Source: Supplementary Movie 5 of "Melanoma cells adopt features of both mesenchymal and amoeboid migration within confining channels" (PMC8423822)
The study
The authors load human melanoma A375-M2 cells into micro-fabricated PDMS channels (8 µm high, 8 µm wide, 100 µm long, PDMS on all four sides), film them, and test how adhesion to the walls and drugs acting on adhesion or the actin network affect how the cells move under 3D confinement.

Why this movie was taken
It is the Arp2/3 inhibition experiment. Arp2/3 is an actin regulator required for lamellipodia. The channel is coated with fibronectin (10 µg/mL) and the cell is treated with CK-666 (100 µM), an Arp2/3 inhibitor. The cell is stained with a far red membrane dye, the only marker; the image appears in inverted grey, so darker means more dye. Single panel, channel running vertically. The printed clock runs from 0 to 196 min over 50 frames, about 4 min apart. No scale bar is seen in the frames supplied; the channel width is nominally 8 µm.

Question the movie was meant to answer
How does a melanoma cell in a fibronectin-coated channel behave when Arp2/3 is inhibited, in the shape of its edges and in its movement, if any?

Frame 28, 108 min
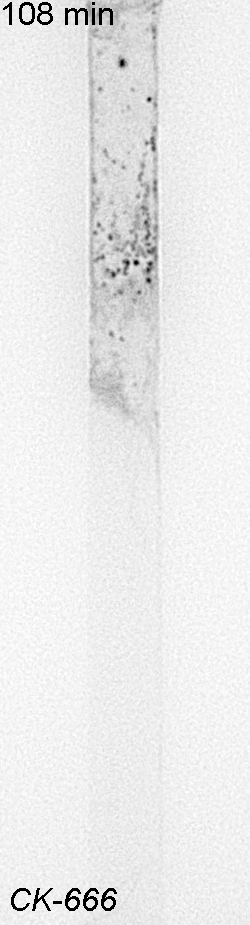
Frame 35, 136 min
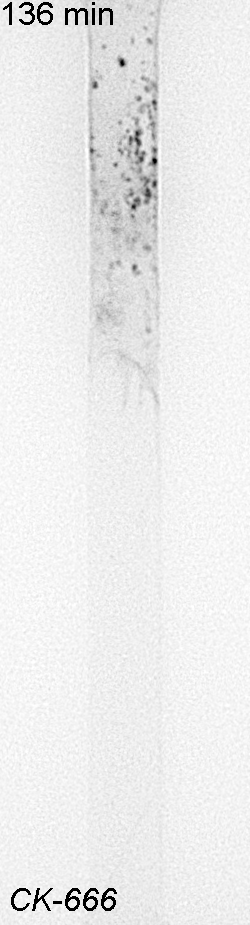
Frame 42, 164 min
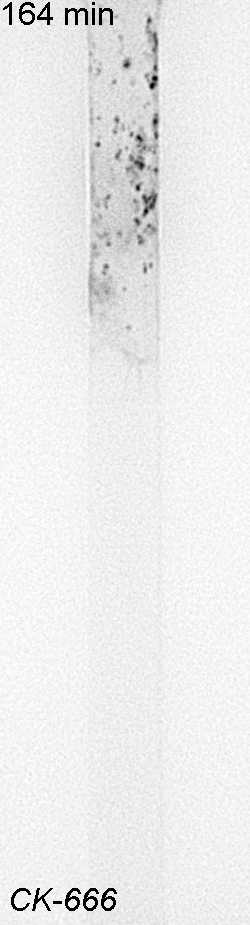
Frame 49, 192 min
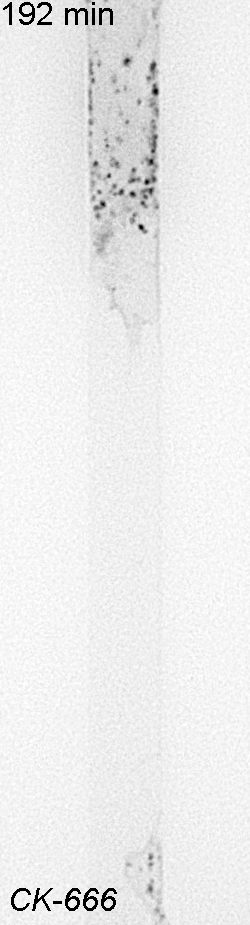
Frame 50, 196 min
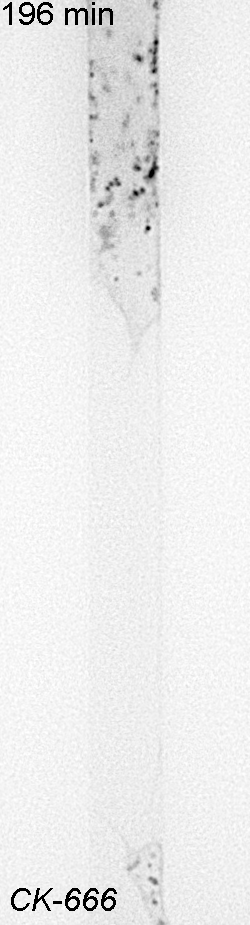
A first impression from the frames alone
The late slowing may begin after the front leaves the channel, not from a failing motor. Seen: with an 8 µm channel width, the field is about 100-105 µm long, close to the stated 100 µm channel length. The leading corners leave view from about 88 min and the body almost stops after about 136 min. Processes of the second cell (144, 168-176 min) curve in at the opposite limit from slightly outside the line of the tail-side wall, as if rounding the channel mouth. Inference: if that mouth lies near the limit of view, the other mouth lies near the opposite limit, and the first cell's front would have emerged into open space by about 90-110 min. Spreading outside, without opposing walls, could change traction and leave the nucleus-bearing body inside. The late stall would then report an exit from confinement and not a CK-666 effect. It would also weaken the idea that the second cell chose its wall by following a trail.

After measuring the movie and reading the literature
Cells slow once their front leaves the channel
In both filmed cells whose front reached the rounded end of the channel, one given the drug and one not, the part still inside slowed afterwards, so the late slowing need not be a drug effect, but similar slowing also occurs inside channels and the link to leaving is not proven.

The test that matters most came out partly against the finding: slowing is not specific to exit. A scan for at least twofold slowing finds it in 2 of 2 cells whose front leaves, but also 4 times in cells still inside, once in the CK-666 cell itself and three times in the Dasatinib cell. The uncropped field and exit-aligned tracks of many cells cannot be had. Cause is therefore untested.

What is seen is solid. Averaged over frames, both channel walls are straight for about 890 px and turn outward at the extreme top and bottom, as the rounded ends in Fig 1A predict. With a field of 97-103 µm, both ends begin just within view, although the space beyond is not seen. The CK-666 cell's right corner bends round the flare at 88 min and its web follows at 104-108 min. The tail then slows from 0.43 to 0.12 µm/min with a break at 112 min, and granules break at 120 min and are nearly still after 136 min. The tail never stops, and its speed was already falling from about 60 min, so the onset is less sharp than the break suggests.

The BSA cell, with no CK-666 and, by Fig 4B, no focal adhesions, follows the same order. Its front enters a flared mouth at about 76-100 min; its rear slows from 0.28 to 0.10 µm/min with a break at 108 min, then shoots out at 0.92 µm/min by 168 min. So slowing after front exit does not need CK-666, and at least in that cell the motor had not failed. Adhesive spreading outside is not needed there either. The BSA rear had also been slow earlier, at about 16-48 min.

I therefore keep two claims apart. The late stall should not be read as a CK-666 effect: likely (0.85), because it can be explained by exit or by ordinary pausing. Exit itself causes it: even odds (0.5). The long duration in the CK-666 cell and the joint halt of its granules favour exit; the frequency of ordinary pauses weighs against.

The paper notes that fast Dasatinib cells leave (Fig 3E) but shows this cell only to 36 min, Fig 5 has stills only, and no exit slowing or rule for half-exited cells is given. The nearest result opened is a simulation of droplets that slow late in pore crossing. What is left as new is a two-cell observation, useful as a caution.

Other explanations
1. Spontaneous pause unrelated to exit (0.35). For: 4 non-exit slowings in 3 cells, including a reversal of the Dasatinib cell at about 160-220 min. Against: in the CK-666 cell the granule body moved steadily at 28-136 min, and 2 of 2 exiting cells slow with similar lag.
2. Failing motor, late CK-666 effect or light damage (0.1). For: the CK-666 cell has not left by 196 min. Against: the undrugged BSA cell slows and then regains 0.92 µm/min; a second CK-666 cell is actively entering.
3. Nucleus or granule mass held at the mouth (0.15, overlaps exit; cannot be tested, nucleus unmarked). Against: exit widens, and 8 µm is above the 7 µm nuclear limit the paper cites.
4. Crop artefact: possible for granules, rejected for the tail, which stays in view.
5. Stage drift: rejected.
6. Contact from the second cell (below 0.05): about 50 µm away when seen.

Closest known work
Nearest, passages read: PMC9968312, simulated active droplets crossing an adhesive pore. Same: a second sharp slowing late in passage that temporarily arrests motion, and a slow final stage at exit. Differs: simulation, short gap. Left as new: a similar sequence in two real melanoma cells at the end of a long channel, cause untested.
PMC2806915 (passages read): Panc-1 cells classed penetrating, invasive (stop or turn inside) or permeative; shows stops inside channels are ordinary, no exit-aligned speed in passages read.
PMC11806051 (passages read): same classes, MDA-MB-231; no exit-aligned speed in passages read.
PMC4262208 (passages read): Dictyostelium in channels joined to reservoirs; no exit speed found.
PMC12117036 and PMC10729874: not opened, abstract openings only; confined migration, not exit.

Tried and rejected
Specificity scan for slowing without exit: came out partly against, 4 episodes, so probabilities were lowered. Automatic leading-edge row: unusable above y~28 because of the clock. BSA granule peak jumps between clusters, not used. Stage drift and crop bias checked. Trail-following by the second cell: it rounds the mouth at the right corner; trail use neither supported nor excluded. Nucleus not locatable with one membrane dye. Ten literature searches, several irrelevant, so the lack of an exact match is weak evidence.

